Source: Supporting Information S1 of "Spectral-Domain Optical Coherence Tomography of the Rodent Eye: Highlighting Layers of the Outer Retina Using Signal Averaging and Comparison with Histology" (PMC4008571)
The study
The authors image the retina of living, isoflurane-anaesthetised mice and rats by spectral-domain optical coherence tomography (SD-OCT; Bioptigen 840 nm), develop a way of combining scans, and compare the images with histological sections.

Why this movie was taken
It is the raw .avi before processing in Fiji/ImageJ, that is, before alignment (StackReg) and summing of the frames into one image. Single panel, greyscale, no stain or label: brightness reports reflected light. Each frame is a cross-sectional scan of the back of the eye. The 16 frames fit the 16-image acquisition, described as sampled every 1 µm, so frame order may reflect position as well as acquisition time. The animal is not stated for this file; the related Figure S1 uses a pigmented C57BL/6JRj mouse. No clock or scale bar is printed, and the frame interval is not given.

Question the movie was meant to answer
What do individual scans look like before processing, how visible are the retinal layers, and how much does the image vary or shift between frames?

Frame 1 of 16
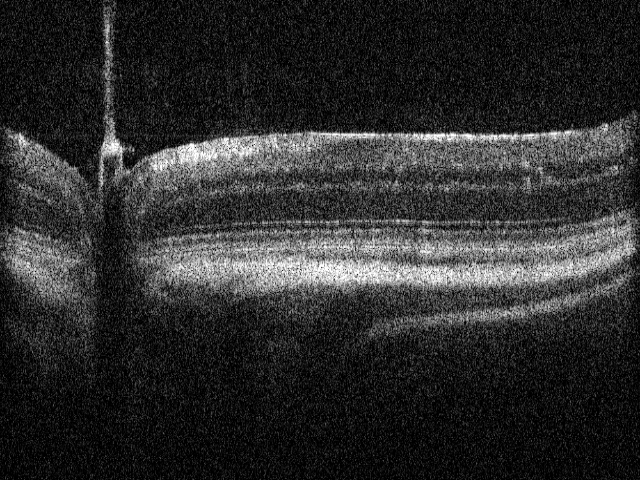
This is the living retina of an anaesthetised rodent, cut in cross-section through the optic nerve head. Light crosses the neural retina to reach the photoreceptors; their signals return through bipolar cells to ganglion cells, whose axons run along the inner surface and leave at the disc. Without any label, contrast comes from tissue structure: axons, synaptic layers and membrane stacks scatter strongly, while packed cell bodies scatter little. The scans test how much of this order one pass can reveal.

The retina looks attached and well laminated. Its axon layer brightens and thickens toward the disc, where the layers stop as fibres turn into the nerve. Below the inner plexiform layer, the dark inner nuclear layer, thin outer plexiform layer and broad dark outer nuclear layer follow in order. A fine line beneath them, fading toward the disc, fits the external limiting membrane, where Müller glia join photoreceptors; the next bands are probably inner/outer segment structures, then pigment epithelium and choroid. The deepest oblique band may be sclera.

A stalk rises from the disc into the vitreous, probably a remnant of the fetal hyaloid artery; some hyaloid vessels outlast four weeks of age in wild-type mice (PMC6853881). Its bright base already caps two limbs that straddle a dark core and enter the nerve head, as a vessel wall or glial sheath might, though shadow from the cap could also darken the core. Speckle blurs the fine outer bands, and one frame cannot show motion or blood flow.

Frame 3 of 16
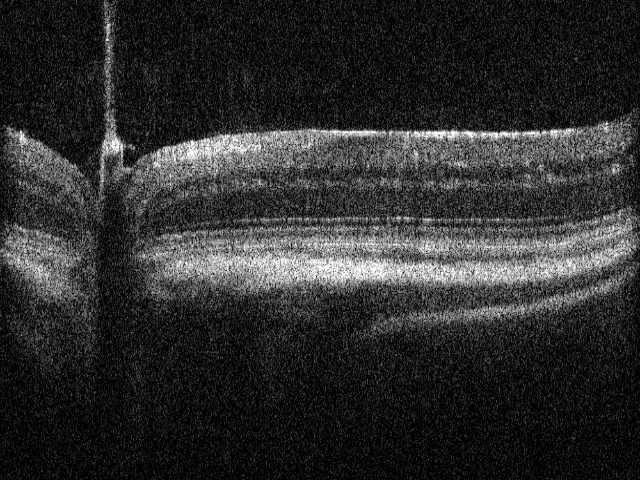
The retina keeps its architecture across these scans: layer order and thickness hold, with no sign of swelling or detachment. The inner surface, external limiting membrane and outer bands all lie very slightly nearer the vitreous, by about 2% of retinal thickness, so the tissue has shifted almost as a unit rather than changed shape. Breathing, pulse or slow eye drift under anaesthesia could do this. A change of section is less likely, because the speckle grain within the plexiform and nuclear layers is largely preserved and moves with the tissue: nearly the same scatterers are being cut.

That also limits what persistence can prove here, since grain that stays the same can mimic small structures. Continuous layers are safer. The external limiting membrane remains a fine line over most of the section but fades toward the disc, perhaps because light is weakened by the thick axon layer or meets the junctions at an angle; that need not mean the junctions are missing. The stalk stays straight and anchored at the disc, which fits a hyaloid remnant but does not prove it. Bright points recur along the inner nuclear layer's borders, especially away from the disc. They are probably capillaries of the intermediate and deep plexuses cut in cross-section, though flow itself is not resolved.

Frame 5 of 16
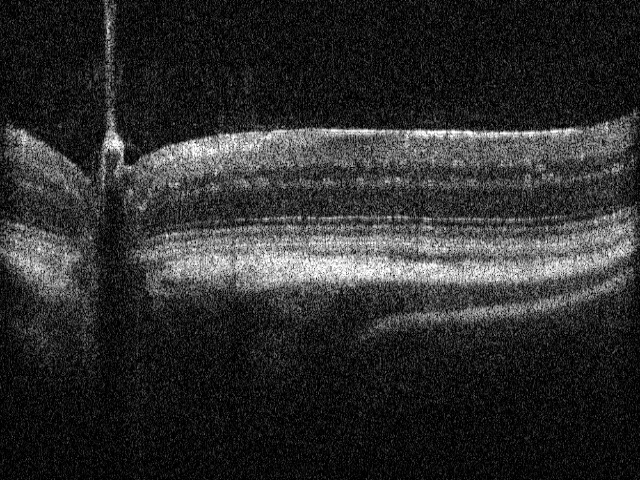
The retina shows no physiological change: its lamination and thickness hold, and its earlier slight rise toward the vitreous has slowed, adding only about 1% of retinal thickness near the disc and nothing at the far end. What varies is fine detail. The short spur beside the stalk's base fades, the axon layer near the disc dims by a few percent, and the speckle grain of the inner retina changes much more than it did over the first scans. Vessels and axon bundles would not remodel between successive scans, so the scan plane is probably cutting slightly different tissue.

The outer plexiform layer now looks more beaded, with spaced bright points. Because the surrounding grain has partly changed, points that stay at the same sites are better candidates for real anatomy. This supports the reading of deep-plexus capillaries in cross-section, which would supply bipolar and horizontal cells near the photoreceptor synapses. Far from the disc, stacked points span the inner nuclear layer, possibly a vessel linking two plexuses.

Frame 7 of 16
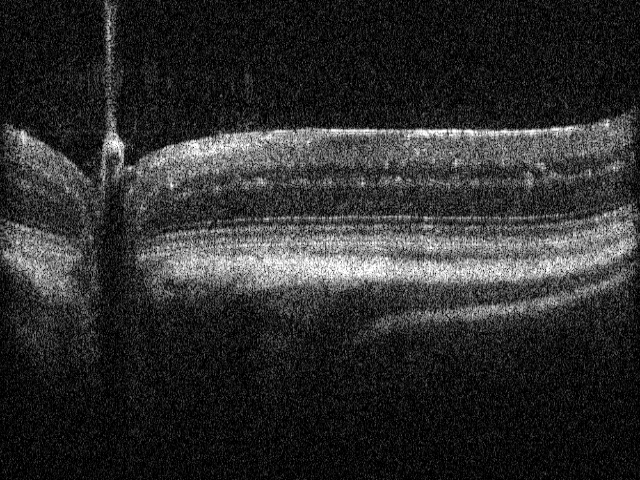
The retina is physiologically steady: its layers keep their order and thickness, and its slight shift toward the vitreous is too small to suggest more than residual eye motion or a change in scan position.

The capillary network gives the clearest new detail. Far from the disc, the stacked points in the inner nuclear layer stay at the same site, and a short curved streak now joins them along the outer plexiform layer. This strengthens the reading of a vessel linking the intermediate and deep plexuses, with the scan now probably catching a segment lengthwise. Such links carry blood to the outer border of the inner retina; the photoreceptors beyond depend largely on the choroid. Passing red cells and speckle could also make these points flicker, so brightness alone does not show flow.

A bright spot at the inner surface farther out persists into this frame and may be a superficial vessel or axon bundle.

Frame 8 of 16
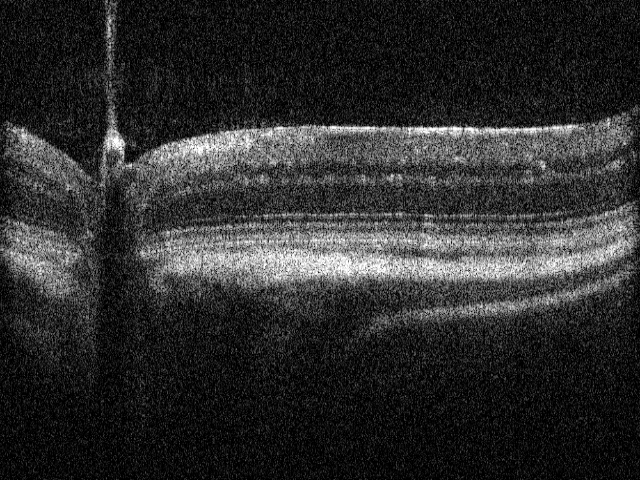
The retina moves slightly toward the vitreous as one piece within a single frame step, by about 2% of its thickness: inner surface, external limiting membrane, outer bands and the deep oblique band rise by about the same amount, with layer thickness unchanged. That argues against swelling or fluid shift and fits a small movement of the eye or head, perhaps with a breath. The speckle grain of the inner retina carries over from the previous scan, so nearly the same section is being cut and the movement is mainly along the beam.

The vessel candidates change more than the layers. A bright point near the disc, at outer plexiform depth, disappears after brightening only in the previous frame, while several farther out persist. Far from the disc, the upper inner nuclear layer point remains, but the points below it weaken, so the proposed link between plexuses is less secure than I suggested. The superficial spot farther out also fades. Since the section has hardly changed, loss from the scan plane is not the only explanation: a changing column of red cells within a capillary, or noise, could make such points flicker. None of this shows that perfusion stopped.

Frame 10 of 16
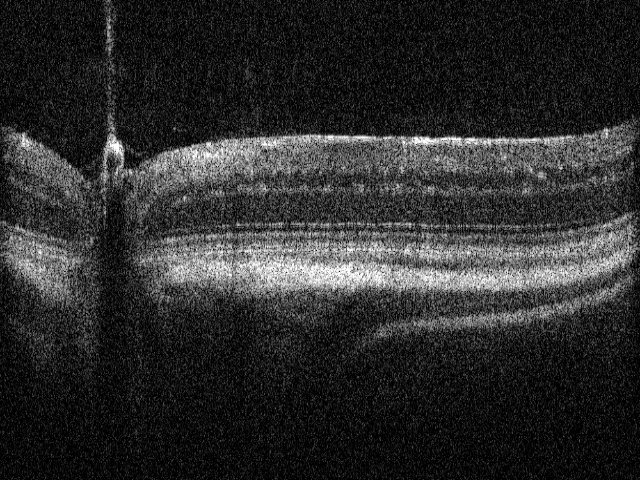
The whole retina sinks away from the vitreous, reversing the earlier rise, and it does so progressively across the section. The disc end drops least and the far end about twice as much, with inner surface, external limiting membrane, outer bands and deep oblique band keeping their spacing. If the columns are swept from the disc side outward, this slant is what a steady backward movement during the sweep would draw, so eye or head movement, perhaps with a breath, now looks more likely; without timing, the rhythm cannot be tested.

The section moves sideways through the tissue as well. The stalk becomes thinner and dimmer, keeping little more than half of its earlier signal, the axon layer near the disc reaches its dullest, and the speckle grain is largely replaced. The scan has probably slid off the stalk's axis; neither structure would shrink or lose reflectivity this fast.

Far from the disc, the upper inner nuclear layer point persists through this change of grain and now extends obliquely toward the inner plexiform layer, while a point at outer plexiform depth is clear again. This partly restores the case for a vessel linking plexuses. The two limbs and dark core at the stalk's base remain, fitting a hyaloid remnant with a wall or sheath but not showing an open lumen or flow.

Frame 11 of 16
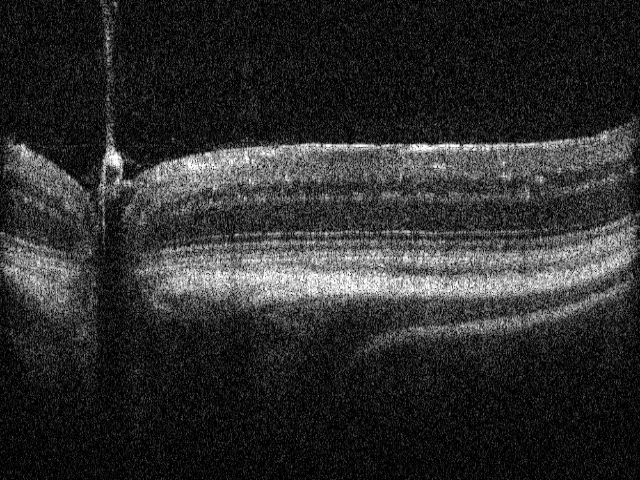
The retina sinks further from the vitreous, but unevenly: the disc, the stalk's base and the nearby layers drop clearly, while the far end drops about a third as much and has already begun to rise. Layer spacing is about the same, so this is not swelling or thinning. The displacement bends along the section, deepest just beyond the disc, which a rigid tilt of the eye would not produce by itself. If the columns are swept from the disc side outward, it reads naturally as one movement caught at its turning point: the eye reaches its greatest depth early in the sweep and starts back before the end. A breath or small head movement could do this, though neither is identified.

The section stays close to that of the previous scan, since its grain is largely kept, and the stalk remains thin. Partway along the retina, a short bright streak lies within the inner plexiform layer, probably a vessel running briefly in the plane, although the shared grain makes speckle harder to exclude. Far from the disc, the upper inner nuclear layer point persists, and a short vertical streak beside it reaches the outer plexiform layer, again favouring a link between plexuses. Neither streak shows blood flow.

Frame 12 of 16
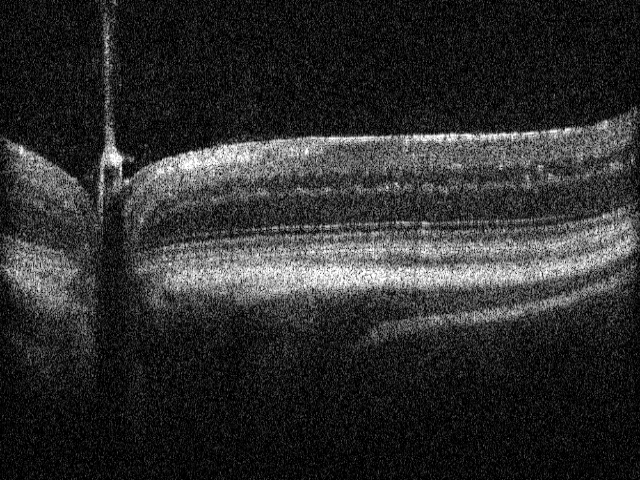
The retina slants steeply in this scan. Far from the disc it rises clearly toward the vitreous, by roughly a tenth of retinal thickness, while the disc and the stalk's base have barely moved. If the columns are swept from the disc side outward, the eye is returning from its deepest point while the scan is drawn: early columns record it still low and late columns record it nearly back. Inner surface, external limiting membrane, outer bands and deep oblique band keep similar spacing throughout, so this is bulk movement and not swelling. The sinking and return together look like a single excursion, as a breath might give, but the cause is not recorded.

The section returns with it. The stalk thickens, the axon layer near the disc brightens, the spur beside the stalk reappears, and the speckle grain again resembles that of the early scans.

Far from the disc, the upper inner nuclear layer point and the short streak toward the outer plexiform layer stay nearly aligned along the retina as the tissue rises. Speckle also travels with the tissue that makes it, so movement alone proves little; what matters is that these points survive while the surrounding grain has changed. A vessel linking plexuses gains support, though flow is still not shown. The two limbs and dark core at the stalk's base also persist.

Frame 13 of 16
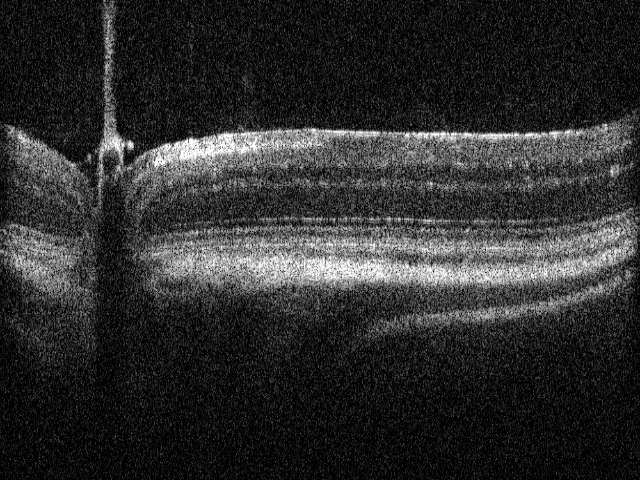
The retina now ends its return: the disc, stalk base and neighbouring layers rise toward the vitreous while the far end barely moves, so the steep slant is gone and replaced by a slight one the other way, as if the eye overshot a little and was settling back during the sweep. Layer spacing holds from the inner surface to the outer bands, so this again fits eye or head movement rather than swelling; whether breathing drives it is unknown.

The section has moved to different tissue again, for the inner retina's grain matches neither the previous scan nor the early ones closely. Near the disc, the axon layer is at its brightest so far, with a sharper lower border, and its bright portion extends farther out. The scan may run more nearly along a ganglion-cell axon bundle, or meet it at a more reflective angle; axons would not thicken this fast. The stalk is also at its thickest and brightest so far, so the plane probably cuts nearer its axis.

A compact bright spot sits beside the stalk's base at the spur's site, with a fainter one on the opposite side; both may be disc vessels cut across. Far from the disc, the upper point of the proposed link is lost and the streak below is weak, while a point nearer the edge brightens. The sideways shift would explain this, so the link remains plausible but unproven.

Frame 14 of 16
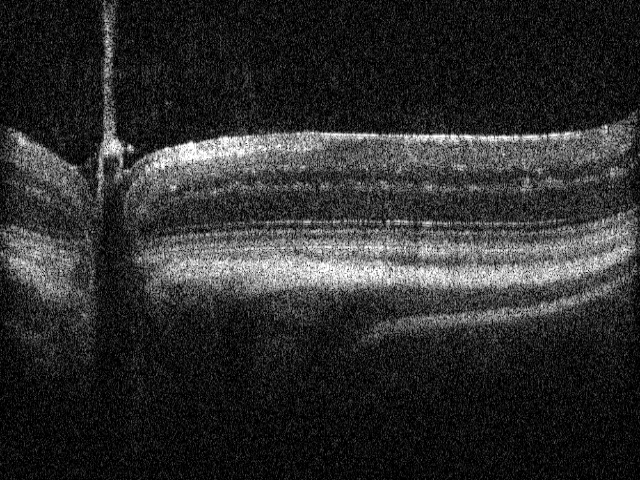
The retina sinks slightly away from the vitreous, mostly as one piece. Its inner surface, external limiting membrane and outer bands drop together with spacing preserved, giving back part of the last rise near the disc. This again fits small eye or head movement, with no sign of swelling or thinning.

Far from the disc, the short streak reaching the outer plexiform layer returns near its earlier site, with a point above it, while the point nearer the edge dims. Reappearance at the same place supports a real vessel linking the plexuses that moves in and out of the scan plane, though flow remains untested. A bright point near the disc at outer plexiform depth is also clear, close to where one was lost earlier. It probably marks a fixed structure whose echo comes and goes; the earlier loss came while the section hardly changed, so passing blood cells or noise, and not only sampling, may make it flicker.

The axon layer stays bright, but its outer part looks grainier. At the stalk's base, the cap is more filled in and the side spot smaller. The two limbs still flank a dark core below, as a section through a slightly different part of a vessel or glial sheath would.

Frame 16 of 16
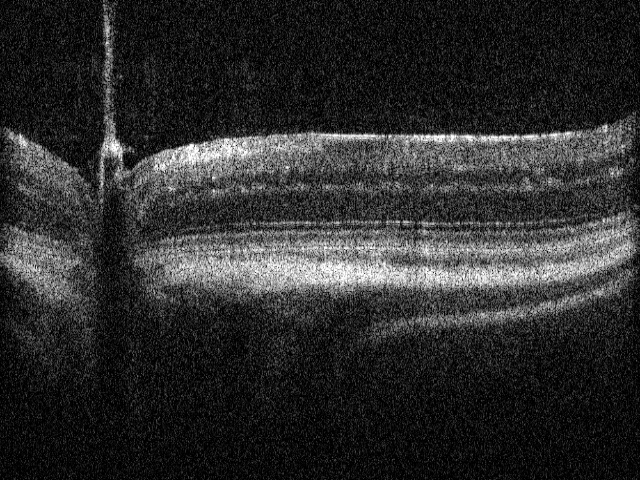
The retina ends the series structurally steady: the inner surface, external limiting membrane and outer bands sink only very slightly together, spacing preserved. Across these scans the tissue has moved by small shifts and one larger excursion, with no visible swelling, thinning or detachment. The section has also come back: the speckle grain of the inner retina, the stalk's width and the spur beside its base again match the first scans.

The ganglion-cell axon layer near the disc loses some brightness and grows patchier, returning to about its starting level, while the outer bands hardly change. Axons would not change so fast, so the beam probably meets the bundles at a less reflective angle or crosses a neighbouring one.

At the disc margin, a short steep streak brightens where the outer plexiform layer approaches the nerve head, then fades but remains traceable. A similar streak was seen at this site in earlier scans, so it is probably the layer bending down, or else glial border tissue or a small vessel. Near the disc, two points stack across the inner nuclear layer, at about the same place as a pair seen early in the series; that recurrence hints at a vessel but does not establish one. The far proposed link persists faintly at its usual site, still without evidence of flow.

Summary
The retina carries photoreceptor signals through bipolar cells to ganglion cells, whose axons leave at the optic disc. Synaptic and axon layers scatter strongly, packed cell bodies weakly, so lamination shows without a label. From frame 1 to 16 (no clock or interval is given), layer order and thickness hold, with no visible swelling, thinning or detachment.

The tissue moves as a unit: a slow rise toward the vitreous to frame 8, then one larger excursion, away in frames 9–11 and back in frames 12–13, before settling by frames 14–16. The slants in frames 10–12 join into one smooth curve if each scan is swept from the disc side outward, so they are probably movement during the sweep and not a rotated eye. A breath could do this, but is not recorded.

The section moves sideways too. Speckle grain, stalk width and axon-layer brightness form groups: frames 1–3, frames 4–8, frames 9–11 (stalk thin, axon layer dull), a partial return in frame 12, a jump in frame 13 (both brightest), then a return, so that frames 15–16 match 1–3. Beads at outer plexiform depth are probably deep-plexus capillaries. Neither growth nor blood flow is shown.

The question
Mostly answered. Single scans show the axon layer, plexiform and nuclear layers, external limiting membrane and several outer bands (frames 1, 7, 16), but speckle blurs boundaries between fine outer bands, and the external limiting membrane fades near the disc. Shifts stay within about 3% of retinal thickness per frame step through frame 8, but the full excursion from frame 8 to 11 is about one sixth of it, roughly the depth of the inner nuclear layer. Unaligned summing would therefore smear thin layers, and the slant in frame 12 means vertical shifting alone would not suffice. Fine content also changes between frames, which alignment cannot undo. Return of the early grain at the end argues against a steady step through new tissue, unless eye movement cancelled it. Averaging the authors' aligned version of these scans makes the external limiting membrane, plexiform beads and outer bands much clearer.

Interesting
A stalk persists from disc to vitreous, with two limbs around a dark core at its base in every frame. It may be a hyaloid artery remnant with a wall or glial sheath; I am fairly confident of a remnant, unsure of a lumen. OCT angiography or fluorescein would test flow, and histology with endothelial and glial markers its identity.

Far from the disc, points and a streak recur across the inner nuclear layer (frames 1–12, 14–16; upper point lost in 13). They outlast changes of speckle grain, so they are probably real and could be a vessel linking the intermediate and deep plexuses; confidence is moderate. Repeated scans at a fixed plane with angiography, then a lectin-stained whole mount, would test this.

Axon-layer brightness near the disc falls by about 15% to frames 9–10, peaks in frame 13 and returns, in step with the stalk and speckle grain. Neighbouring axon bundles, or a changed beam angle, could explain it; nerve fibre reflectivity is known to depend on angle (PMC5745103). I am fairly sure it is sampling rather than physiology. Dense volumes at several beam angles, matched to neurofilament-stained bundles, would separate these.

